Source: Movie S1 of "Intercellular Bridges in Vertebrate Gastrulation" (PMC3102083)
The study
The authors label the membranes of a scattered subset of cells in living zebrafish embryos, so that single-cell outlines stand out, and use confocal microscopy to study cell shape before and during gastrulation, mainly in the epiblast.

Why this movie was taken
It follows membrane-labelled cells over time at the late blastula stage. The embryo is wild-type (AB) apart from the injected markers. Green is mDendra2, a fluorescent protein anchored to the plasma membrane by a Lyn lipid-anchor sequence and expressed mosaically, so only some cells are green. Red is H2B-mCherry, a chromatin marker expressed ubiquitously, showing nuclei of labelled and unlabelled cells; overlap looks yellow. Single panel, confocal time-lapse, 15 frames; frame interval and total duration are not stated and no clock is visible in the two frames seen. Scale bar 25 µm (white bar in the first frame). The thin horizontal white line across the image is not explained.

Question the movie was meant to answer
How do the shape, position and membrane outlines of the green cells, and their relation to one another, change over time at this stage?

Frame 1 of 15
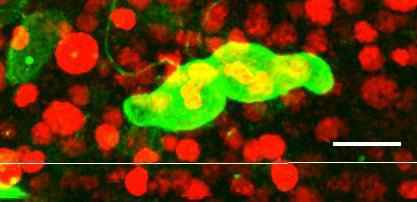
The late zebrafish blastula is a mound of loosely packed, rounded deep cells, capped by the thin epithelial enveloping layer and resting on the yolk syncytial layer. From other work, deep cells around this stage become motile: cortical actomyosin contraction can push out rounded blebs, while cadherin contacts hold neighbours together, and cells begin to slip between one another as the blastoderm thins in epiboly. Lyn-anchored mDendra2 in only a few cells makes individual outlines readable within a crowd marked by H2B-mCherry chromatin, so the movie can test whether these cells hold their shape, extend protrusions, or change contacts and neighbours.

At the start, two strongly labelled cells lie end to end, spanning almost 80 µm and still in broad contact, with their boundary marked mainly by a notch on one side. Each holds a bright, irregular H2B-mCherry mass beside that boundary: a bent, two-lobed body in one (the near cell) and an oblique bar in the other (the far cell), each about 18 µm long. Most surrounding nuclei, belonging to unlabelled neighbours, are rounded as in interphase. The paired masses suggest sisters whose nuclei are reforming after mitosis, although squeezed nuclei, or overlap in a projection, could look similar, and one frame cannot show descent. The fainter patches over both cells are probably neighbours' nuclei. The outer ends taper into smooth, blunt lobes, suggesting bleb-like or lobopodial protrusions; whether they are extending or retracting is still unknown. A long, fine process already curves in to the near cell, so it may have another thin contact.

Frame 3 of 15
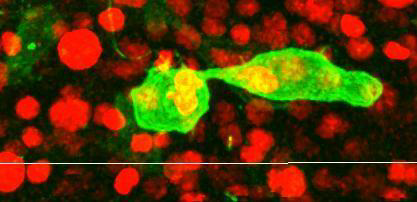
The two labelled cells are pulling apart but stay joined: their broad contact collapses within one frame to a neck about 5 µm wide, which then narrows into a membrane strand about 4 µm wide. The far cell's blunt outer lobe advances steadily by about 18 µm while its rear tapers into the strand. The near cell withdraws its outer lobe and becomes compact, then angular, probably where its cortex tenses against adhesive contacts. So one lobe was extending and the other retracting.

H2B-mCherry shows one chromatin mass on each side of the strand and none along it. The near cell's is still lobed but filling out, and the far cell's bar shortens into a more compact body. Chromosome segregation is therefore over, if a division produced this pair, and the narrowing neck could be late cytokinesis, with a bridge left because abscission is incomplete. Migration then adds to the pulling: the chromatin masses part by only a few micrometres, much less than the far cell's front advances. A cadherin-anchored tether drawn from one cell remains possible, because mDendra2 outlines membrane but cannot show whether cytoplasm is continuous. Surrounding nuclei shift only slightly.

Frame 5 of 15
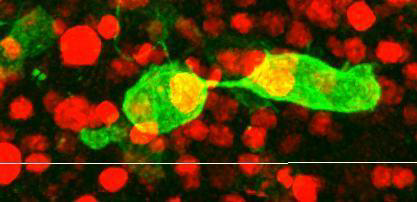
The pair is still separating, and the bridge between them stretches and thins: it more than doubles in length, to about 13 µm, and loses about half its width, but does not break. Most of the lengthening comes from the far cell hauling in its tapered rear, because its front has stalled and its narrow lobe is spreading into a broad end with a small corner protrusion. The other cell relaxes from angular to smoothly oval, consistent with a change in cortical tension or local adhesion.

H2B-mCherry now shows a large, rounded nucleus in each cell, both facing the bridge; the near cell's has lost its lobes and grown. Lobed chromatin smoothing and swelling is typical of nuclei reforming after mitosis, so recent sisters with a persistent cytokinetic bridge look still more likely, although overlapping nuclei in a projection could mislead, especially in the far cell. In the zebrafish enveloping layer, daughters stay joined by such bridges for about 26 minutes before scission (PMC8034978).

Beside the near cell, a weakly labelled process that ended in a small knob one frame earlier now extends as a brighter, rounded lobe, probably a fast bleb, or a cell part entering the imaged depth.

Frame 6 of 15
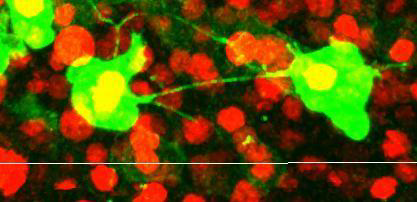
The pair is now much farther apart, and both cells have changed from smooth ovals to angular, multi-armed shapes, while a thread about 55 µm long still links them, roughly four times its former length. The near cell has shifted most of a body length away from its partner, the far cell about half as much, and the far cell has drawn in its rear and swung a blunt lobe off to one side. The pattern of unlabelled nuclei also changes throughout the field, unlike in earlier steps, and another strongly labelled cell has appeared nearby. Much more time has probably passed, or the view was reset, so how the cells got here is unseen and I am assuming these are the same two.

Unlabelled neighbours probably shape the near cell: its edge curves around one of their nuclei, between a new horn and the stalk of the thread. A second fine process forks from that stalk, with no labelled partner at its far end. It may be a filopodium or adhesive tether arising beside a sister bridge, so the fork does not settle what the main thread is. Thin processes also extend from the far cell.

The fate of the rounded lobe beside the near cell cannot be followed across this jump. The uniformly stronger mDendra2 may reflect gain.

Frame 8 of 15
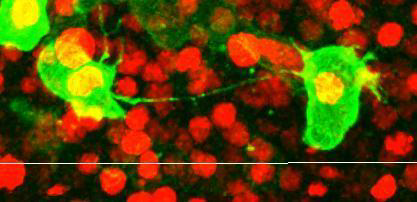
The two cells remain tethered as they separate further, and the connection is now stretched to about a quarter longer, thinner and beaded. It fades along its middle before reappearing as a continuous strand, so it probably shifted in depth rather than breaking and rejoining. Its shallow bow suggests either low tension or deflection around unlabelled neighbours.

The near cell accounts for most of the separation. It pushes a broad lobe away from its partner, around or beneath a neighbour's large nucleus, and its own nucleus follows, while its thick stalk is drawn in to leave the thread. Its former horn shrinks to fine processes, probably retraction fibres still anchored to neighbours.

The far cell's blunt lobe broadens, briefly splits and then extends as a wide column. A tuft of thin processes spreads from its outer flank, so this cell makes broad and filopodium-like protrusions at the same time, probably by locally different cortical actin activity. Lower mDendra2 signal in both cells fits a gain change and may exaggerate the thinning.

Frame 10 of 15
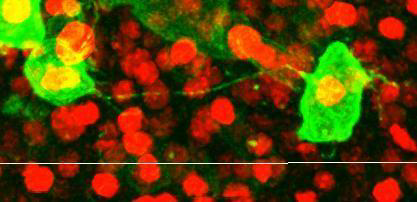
The near cell keeps crawling away from its partner, and its rear detaches from its surroundings. Its nucleus moves about a nuclear width, while the far cell's hardly moves. As the near cell draws in its trailing corner and side fibres, it becomes compact; the neighbouring nuclei it had overlapped are uncovered, so that overlap came from projection or close apposition. Its leading edge now meets or overlaps another labelled cell.

The thread lengthens by roughly a tenth and develops a dim gap, but both sides stay aligned without visible recoil. It may be dipping out of the imaged depth, or it may have broken while neighbours hold the pieces in place. Its bends among unlabelled nuclei favour local anchoring or obstruction over a freely taut tether.

The far cell reshapes in place: a tapered apex rises opposite its broad column, and the column briefly splays into two corners before one retracts. Its flank tuft resolves into fewer, longer processes. Such exploration without net travel probably reflects competing protrusions and adhesions.

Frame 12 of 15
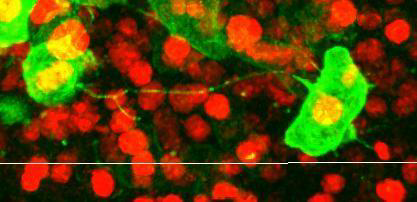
The pair stays linked, and the far cell now begins to move. Its nucleus shifts by about two-thirds of its own width while its broad column swings obliquely back toward the partner's side, so cell body and protrusion are advancing together. This movement runs mostly across the line between the cells, so their nuclei part by only about 4 µm more, to about 104 µm, and separation is levelling off. The long processes on its outer flank shrink to stubs, and a small wedge with a fine fibre appears lower on that flank, suggesting turnover of anchorage. A second, smaller H2B-mCherry body drifts across this cell relative to its own nucleus, so it probably belongs to an overlapping neighbour.

The near cell draws in its rear and rounds up, and its nucleus moves only a few micrometres.

The dim gap fills in, which makes the break I raised earlier less likely. The thread is now kinked where a side branch leaves it and runs over unlabelled nuclei, as expected if the branch is anchored and pulling. The branch shows that a second process joins or crosses the thread; a sister bridge with a filopodium or tether attached would look the same. Near the far cell the join is faint, so continuity there is uncertain.

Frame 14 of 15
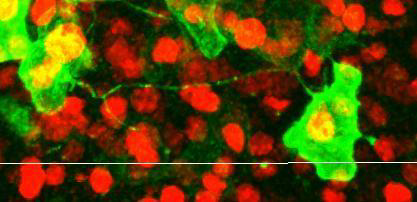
The far cell redirects its advance: a new wedge forms at the base of its oblique column and grows into a broad, blunt-ended lobe, while the old column is left as a side horn. Its opposite apex draws in and its nucleus follows by roughly half a nuclear width, so the cell is translocating as well as reshaping. It still moves across the line to its partner, and the nuclei stay about 103 µm apart. The nucleus becomes a teardrop pointing away from the new lobe, probably squeezed by cortical contraction or drawn out by resistance behind it. On the outer flank, the wedge thins to a bead-tipped process beside a neighbour, consistent with lingering adhesion.

The thread survives this movement. It now bends sharply near an unlabelled nucleus and runs visibly into the far cell, making the continuity I doubted more convincing. Its second V-shaped kink, where the side branch curves past another nucleus, supports local anchorage.

The near cell elongates, extending a blunt lobe roughly parallel to its partner's. Beside the far cell, on the side facing the partner, an unlabelled nucleus becomes a bright, compact bar, possibly a mitotic plate.

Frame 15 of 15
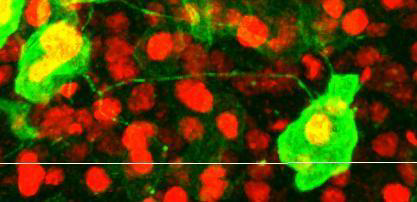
Both cells simplify their outlines while the separation stays level, and the thread still joins them at about the same length. The far cell fills in its angular flank, absorbing the side horn left by its old column, and becomes broadly rounded, while its leading lobe swings obliquely toward the partner's side by about one nuclear width. Its nucleus barely shifts but loses its teardrop point and becomes a smooth oval, suggesting that the force deforming it has eased. The bead-tipped outer process disappears, probably through detachment and retraction. The apex at the cell's rear persists as a short, blunt horn, with a fine process still running from its tip, probably a lingering attachment.

The near cell absorbs its blunt lobe and becomes a smooth oval, now lying fully across the neighbour's large nucleus in projection, consistent with cortical contraction or a shift back along that neighbour. The thread remains bent near both cells, while its side branch becomes patchy, so local anchorage still seems likely. Descent and cytoplasmic continuity remain unresolved.

The compact chromatin bar near the far cell is replaced by a smaller patch, without clear paired chromosome sets, so the possible mitosis I noted is unconfirmed.

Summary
Deep cells of the late blastula are motile: cortical tension and protrusion reshape them, while adhesion and neighbours constrain where they go. Two mDendra2-labelled cells begin in broad contact (frame 1), with paired, lobed chromatin suggesting nuclei just reforming after mitosis. By frame 3 their junction narrows to a neck, and by frame 5 it is a membrane strand about 13 µm long, with a rounded H2B-mCherry nucleus facing it in each cell. Before frame 6 the whole field changes, so an unseen, probably longer interval separates that strand from the 55 µm thread and the angular, branched cells. By frame 8 the thread spans about 70 µm. The near cell then draws in its trailing processes (frames 8–12), while the far cell first reshapes in place and then moves and redirects its protrusion (frames 10–15). The nuclei move from about 90 µm apart (frame 8) to 103 µm (frame 11) and then stay there: the far cell keeps moving, but across the line between the cells. At frame 15 a bent thread roughly 90 µm long still links them. Membrane supply or unfolding probably keeps pace with separation. Real durations are unknown.

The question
The movie answers the descriptive question clearly for this one pair. The cells change from apposed, elongated bodies (frame 1) to separate cells joined by a short strand (frames 3–5), then by a long, thin thread (frames 6–15). Throughout, they alternate between rounded, angular and lobed outlines, so shape is not fixed at this stage. The thread's dim gap in frame 10 fills in by frame 12, favouring persistence.

What the connection is gets only a partial answer. The early frames favour a persistent cytokinetic bridge between sisters, but chromosome segregation was not seen, the jump before frame 6 weakens tracking, and a membrane label cannot show continuous cytoplasm. Nanotubes drawn out as touching cells move apart can look like such bridges, and are told apart mainly by how they form (PMC6997949).

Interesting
1. Lobed chromatin becomes a smooth, rounded nucleus as the cells part (frames 1–5), most clearly in the near cell. This could mean the thread is a bridge whose abscission is delayed. I am moderately confident. Filming from metaphase with a midbody marker would test descent; photoconverting mDendra2 in one cell would test membrane exchange, and a soluble photoconvertible protein would test cytoplasmic exchange.

2. The thread bends among unlabelled nuclei and carries a side branch (frames 12–15), and separation levels off from frame 11. Neighbours may anchor the thread or simply obstruct it, and an overlapping second process could mimic the branch. The thread might resist further stretch, or the far cell may simply have turned. Confidence is low to moderate. Laser cutting would reveal tension through recoil, and imaging cadherin with a label on all membranes would show contacts.

3. Other fine, long processes cross the field, including one curving to the near cell before separation (frame 1) and one rising from the far cell's rear horn (frame 15). Such links may be common, or some may be retraction fibres or filopodia. Their presence is fairly certain, their identity is not. Volumetric imaging with actin and microtubule markers, combined with lineage tracing, would separate these possibilities.

